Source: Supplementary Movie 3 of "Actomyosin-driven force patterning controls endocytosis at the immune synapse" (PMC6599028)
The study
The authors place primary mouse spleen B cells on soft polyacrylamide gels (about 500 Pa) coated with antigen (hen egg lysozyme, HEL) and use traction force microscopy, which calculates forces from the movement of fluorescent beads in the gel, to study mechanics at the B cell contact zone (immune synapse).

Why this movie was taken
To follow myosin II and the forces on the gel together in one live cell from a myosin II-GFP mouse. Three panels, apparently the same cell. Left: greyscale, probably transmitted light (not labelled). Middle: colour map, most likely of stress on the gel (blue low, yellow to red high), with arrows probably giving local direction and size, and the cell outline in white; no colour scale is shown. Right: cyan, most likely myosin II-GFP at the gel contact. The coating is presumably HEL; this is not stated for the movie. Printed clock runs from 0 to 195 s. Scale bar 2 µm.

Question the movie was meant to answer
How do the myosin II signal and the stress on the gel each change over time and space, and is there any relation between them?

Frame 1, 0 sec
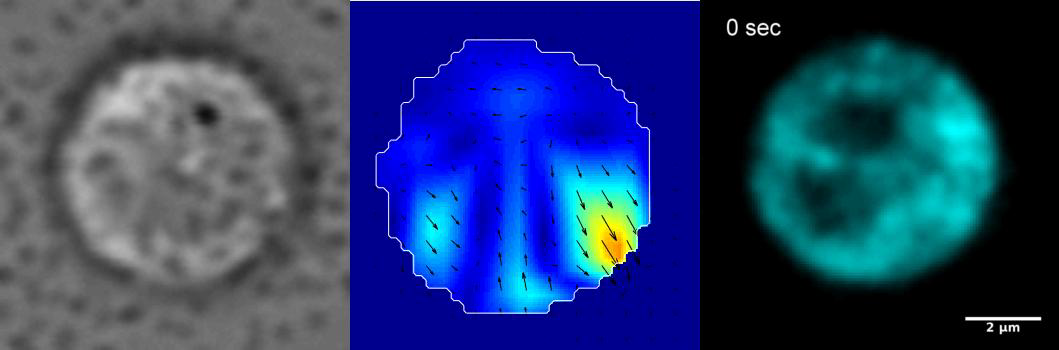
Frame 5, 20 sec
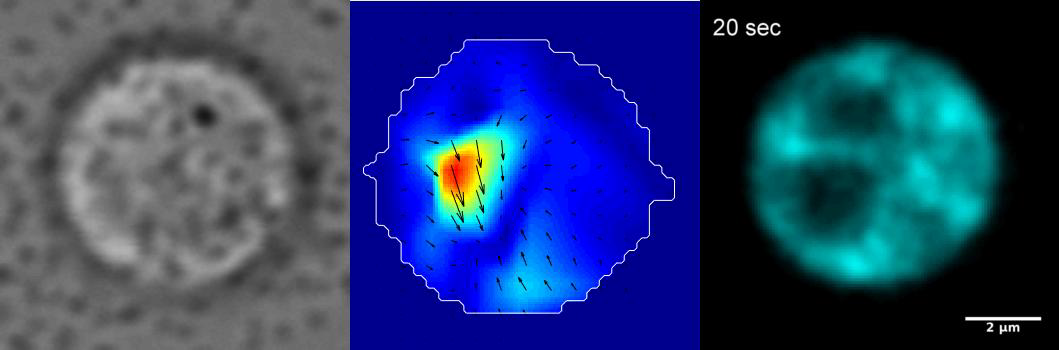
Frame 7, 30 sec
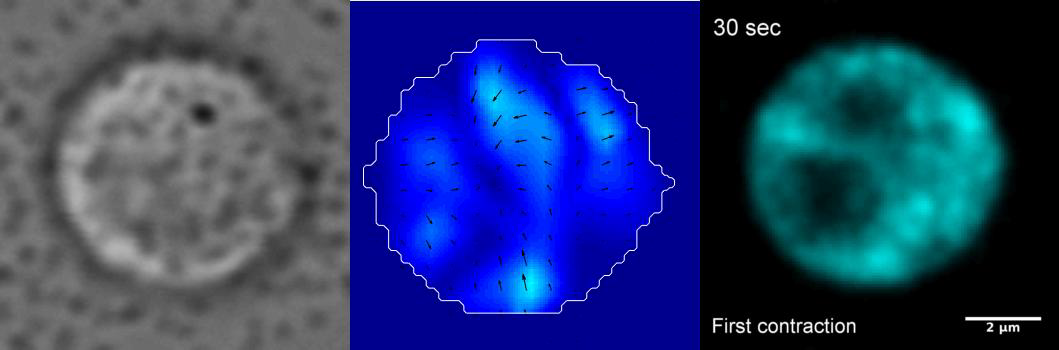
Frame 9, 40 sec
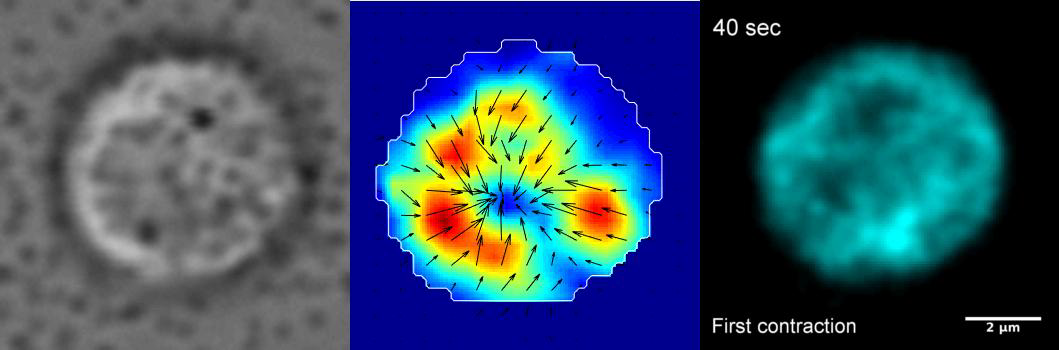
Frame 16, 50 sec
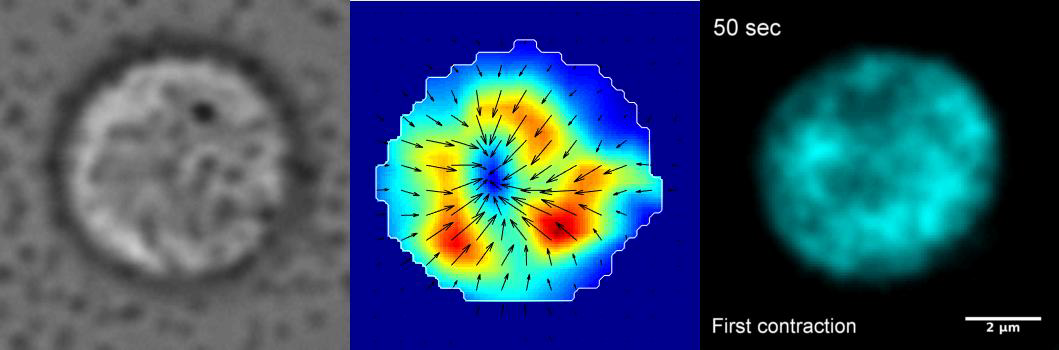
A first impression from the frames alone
A recurrent myosin patch at the strand's outer end sits close to a traction site used again and again. Frames: a myosin patch marks the outer end of the strand at 0, 10, 20-30, 50-60, 115 and 165-180 s. A strong interior stress focus lies within roughly 1 µm of that place at 20-25, 40, 60-65, 130 and 160-170 s. The isolated pulls at 20-25 and 165-170 s therefore use nearly the same site. Inference: this may be a stable mechanical node where a myosin bundle meets a gel anchorage, a local exception to the poor myosin-force match in the notes. The patch is present without force at 180 s, so it would be a place to pull from rather than a force reporter.

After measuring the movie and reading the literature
A reused pulling site, not tied to myosin
In one B cell, one side of the contact repeatedly pulls on the gel at nearly the same place, just inside a myosin-rich spot, but the pull does not follow the myosin, changes direction between episodes, and is one of several reused pulling places.

A B cell on a soft antigen gel pulls inward in pulses. The first reader saw a myosin spot at the outer end of a strand and a pull that kept returning nearby, and proposed a stable node where a myosin bundle meets an anchorage. The tests that could prove a cause (bead tracks, actin imaging, more cells with both signals) cannot be run on this material.

What is seen. After the panels are registered, the myosin spot is bright for its radius in 13 of 13 claimed frames. A strong stress focus lies nearby, within 1.0 um in 6 of the 9 chosen force frames and within 1.3 um in all 9. The two isolated episodes, at 20-25 s and 160-175 s, use nearly the same place, though the focus shifts outward at 175 s.

The site is preferred. My first held-out test said it was not, but that test removed only the site's own strong frames. Fairer versions put the inner position among the highest at its radius: top 1% by median, top 3% from 80 s on. Without the isolated episodes this weakens to 19%. At the patch itself the all-frame figure is 12%. These are ranks among angles in one cell, not significance tests.

The myosin link does not hold. Myosin at the focus is unremarkable in 9 of 9 frames, and myosin at the site does not predict stress there (rho -0.05). Stress at the patch exceeds that at similarly bright patches in only 21 of 39 frames. In 5 of 13 claimed frames the patch has below-median stress, although in 6 it is above the 80th percentile.

Direction also argues against one strand pulling on one anchorage: resolved arrows lie about 70-80 degrees from the strand at 20-25 s, near it at 160-165 s, and 58 degrees to the other side at 175 s (few arrows).

Nor is it the only such place. Stress is high in 75% of frames at the top, 62% at the bottom and 60% here. Two of two other stimulated cells reuse sites, 85% and 69% of the time, against 21% on BSA and none in the knockout, one cell each.

So the ordinary reading is a ring of inward pulling with a few preferred spots, one of which shares a sector with a myosin patch. Sparse beads may fix some positions, and abrupt jumps also occur on BSA. The paper compares myosin and force over the whole synapse, and its Fig. 4f shows stress spots in similar places over time. What remains is small: a reused site whose force does not follow local myosin, in one cell.

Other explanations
1. A stable node where a myosin bundle pulls along the strand on an anchorage (about 8%). For: shared site; arrows near the strand axis at 160-165 s. Against: arrows about 70-80 degrees off it at 20-25 s and 58 degrees off at 175 s; no myosin-stress correlation; focus inward of the patch. Needs F-actin: untested.

2. Bead sampling or tracking contributes to the isolated pulls or to the fixed position (about 35%; can coexist with the best explanation). For: sparse beads (Movie 1); regularised inversion on a 0.432 um grid; pulls unbalanced within the cell; one-frame jumps above 0.35 of scale in 20 of 238 BSA frames (47 WT, 51 HEL, 0 KO). The Reporting Summary says acquisitions that were too noisy were excluded, so noise was a recognised issue. Against: the pulls last 2-4 frames; colour scales may differ between movies. Needs bead tracks: untested.

3. Non-coordinated force from a protrusive actin patch (about 15%). For: off-axis arrows, inner site. Against: no actin channel; the authors say the algorithm cannot be used for localized forces. Untested.

4. Misregistration as the whole story (under 10%). Moving the offset by 0.3 um leaves patch-frame stress above the mean in 9 of 9 offsets, with 3-17% of rotations as high.

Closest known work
Nearest: PMC6599028 (source, passages read). Same: this cell type, myosin and force, and stress maps in which sites visibly recur (Fig. 4f). Different: myosin and force are compared for the whole synapse, not locally. Left as new: only a measured, position-fixed site in one cell whose stress does not follow local myosin.
PMC8666840 (passages read): in an amoeboid Dictyostelium cell, GFP-myosin patches mostly correlate with high stress along the membrane, the opposite of the weak local match here; different cell, motile, edge-based.
PMC6917489 (passages read): in B-cell synapses most active myosin IIa does not overlap the prominent F-actin structures; no traction in the passages read.
PMC9142150 (passages read): B-cell myosin-2A arcs, and ICAM-1-dependent traction that needs myosin; no recurrent strand-end site in the passages read.

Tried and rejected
Rejected: my first held-out test, because it removed only the site's own strong frames and so was biased against it; replaced in a check. Rejected: using the 60% against 55-57% sector count as evidence, because the difference is trivial and mean stress in that same ring is highest at 200 degrees, in the site's sector (0.43). Myosin as predictor of site stress: raw, normalised and lagged by 1-2 frames, rho between -0.05 and 0.11. Transmitted-light panel: out of step over frames 11-19. Movies 1 and 5: no myosin-plus-stress panels.

